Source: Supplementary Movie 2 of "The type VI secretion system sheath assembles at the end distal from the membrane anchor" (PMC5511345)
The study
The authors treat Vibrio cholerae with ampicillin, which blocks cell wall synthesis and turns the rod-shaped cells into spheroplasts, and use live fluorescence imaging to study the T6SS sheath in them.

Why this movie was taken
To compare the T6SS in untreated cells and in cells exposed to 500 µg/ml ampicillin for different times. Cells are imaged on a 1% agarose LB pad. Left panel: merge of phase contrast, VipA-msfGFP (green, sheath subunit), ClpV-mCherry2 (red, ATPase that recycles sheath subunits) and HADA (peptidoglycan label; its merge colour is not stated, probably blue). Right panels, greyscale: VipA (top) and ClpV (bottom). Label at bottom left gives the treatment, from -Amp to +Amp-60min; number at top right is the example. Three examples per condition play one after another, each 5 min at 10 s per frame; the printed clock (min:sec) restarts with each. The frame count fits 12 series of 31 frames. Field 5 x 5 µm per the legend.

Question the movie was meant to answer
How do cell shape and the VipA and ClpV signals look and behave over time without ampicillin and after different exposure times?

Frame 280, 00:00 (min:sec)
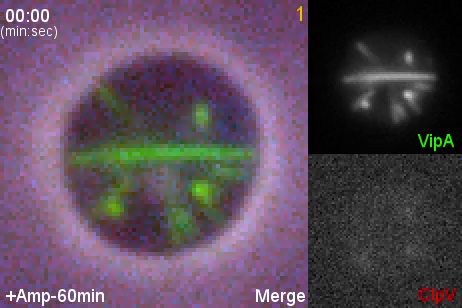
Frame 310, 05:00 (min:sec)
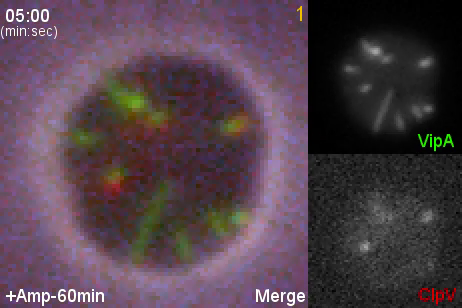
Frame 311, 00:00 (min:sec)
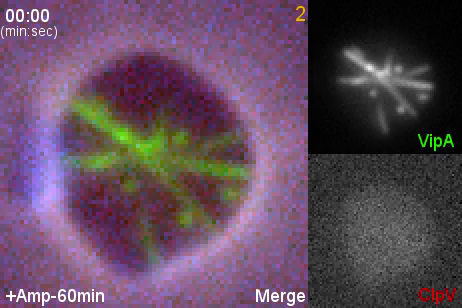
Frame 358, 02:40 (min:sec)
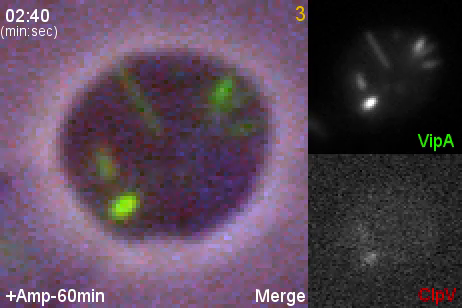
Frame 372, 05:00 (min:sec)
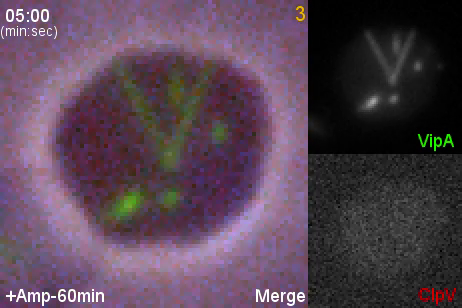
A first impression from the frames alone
A thin, long-lived sheath points into the tapered tip of a spheroplast. Seen: the cell has one pointed end throughout, and a thin VipA sheath runs to that tip at 00:00, 01:20, 03:00 and 04:50 while most other long sheaths are recycled. Inference: a stiff sheath may be pushing out a wall-poor envelope, or the tip may be surviving wall that both shapes the cell and protects or anchors a machine. Either would link sheath mechanics or residual wall to spheroplast shape. The coincidence may also be chance in one cell.

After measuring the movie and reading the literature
Sheath beside a cell's point, probably by chance
In one ampicillin-treated cholera cell a short, unchanging secretion sheath lies beside the pointed end for five minutes, but cells of a mutant that cannot build sheaths also grow points, so the sheath is not needed for the shape and a leftover old cell pole is the likelier, though unproven, cause.

Limits first. This is one cell. The sheath at its point never leaves, so the decisive test, whether the point vanishes with the sheath, cannot be run here. A 41-cell test in Movie 3 failed its own control, and that movie contains this same recording, with a different treatment time in its legend, so it is not a repeat.

The observation is real. In all 31 frames a short VipA rod of about 0.85 um lies near the pointed end; it does not steadily grow or halve, and ClpV shows no clear gathering on it. The point persists too. Most other long sheaths contract, move or are recycled. The rod ends about 0.2-0.3 um beside the apex and it tilts, so attachment at the tip is not shown.

Does the sheath push the point out? Sheaths are not required for points: about 6 of 14 delta-vipB spheroplasts in the paper's Fig. 2b, which cannot build sheaths, have horns or points (counted by eye). This meets the first reader's stated refutation. A second corner of the same cell kept its angle when the long sheath touching it contracted (one event). A contribution in this one cell is not excluded.

Does leftover wall make the point? It is the likelier cause. Dorr and colleagues showed that V. cholerae swells from midcell and that the old poles, still labelled with HADA, are absorbed slowly. In the main movie, 3 of 3 cells at 20 min have HADA-rich horns. At the tip in question the evidence is weak: blue signal is above the rest of the rim in the first frames only, fades to background by frame 331 while the tip stays, and may include halo fringe. The stronger HADA patch, on the left, sits at a concave rim. I therefore give the wall remnant 65%, down from my first 85%.

Does wall protect or anchor the sheath? Untested. One horn at 20 min also keeps a sheath, but sheaths ending near the stronger HADA patch are recycled, and a long-lived sheath in Movie 4 is not at a point. The lifetime of at least 300 s exceeds the 220 s reported for extended sheaths, yet static sheaths are a class the paper itself counts.

What is left as new is the pairing in one cell: an ordinary static sheath beside an ordinary irregularity of spheroplast shape.

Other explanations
1. Sheath pushes the tip out (about 5%). For: coincidence in 1 cell for 5 min. Against: about 6 of 14 sheathless delta-vipB cells are pointed; the rod tilts and ends beside the apex; another corner touched by a long sheath keeps its angle after contraction near frame 331 (44.0 to 44.4 degrees, n = 1, frame noise about 7). A sheath-specific contribution in this cell is not excluded. 2. Wall anchors or protects a sheath (about 8%). For: this cell and one 20-min horn. Against: sheaths ending near the stronger left HADA patch are recycled within about 1.5-2 min; a long-lived sheath in Movie 4 example 4 is not at a point. 3. Static VipA collects in tapered ends (about 12%). For: VipA spots at tapered ends in 4 of the 23 Movie 4 recipients segmented (3 of them in example 5; a check, one 1.0 um2 and briefly sheathed). Against: those are mostly foci, this is a rod. 4. Tip caused by outer membrane, pad or halo effects rather than wall (about 20%); not testable here. 5. Artefact of panels or noise (under 3%).

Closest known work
Nearest for the shape: PMC4401780 (Dorr 2015; passages opened): midcell blebbing, poles left with HADA and absorbed slowly. Same species and drug class; no T6SS, and wild type in broth had no polar appendages at 1-3 h, a limit here. For sheath lifetime: PMC6745524 (passages opened): extended up to 220 s, mean 50 s, n = 150; here at least 300 s, but contraction state is unknown. PMC7545191 (passages opened): polar VipA foci and non-contractile sheaths in mutants; here wild-type T6SS. Left as new: only the pairing, in 1 cell. PMC5797969 and PMC10602287 seen as abstracts only.

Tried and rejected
Movie 3 population test: 64 cells, rejected because blue was used to segment (HADA at sharpest point -0.25 +- 0.10, VipA 0.18 +- 0.12). Second version, 41 isolated cells: VipA 0.08 +- 0.17 (p 0.95), persistent VipA 0.04 +- 0.18, HADA -0.07 +- 0.16; HADA control failed and some contours were distorted, so neither result counts. Tip HADA control: rim maps of 9 treated series found the 20-min horns, but for this tip only a weak early excess; this lowered my probability from 85 to 65%. Across the 9 series blue correlates with brightness (0.24-0.82). Movie 4 pointed recipients are mostly crowded, so packing can make corners.

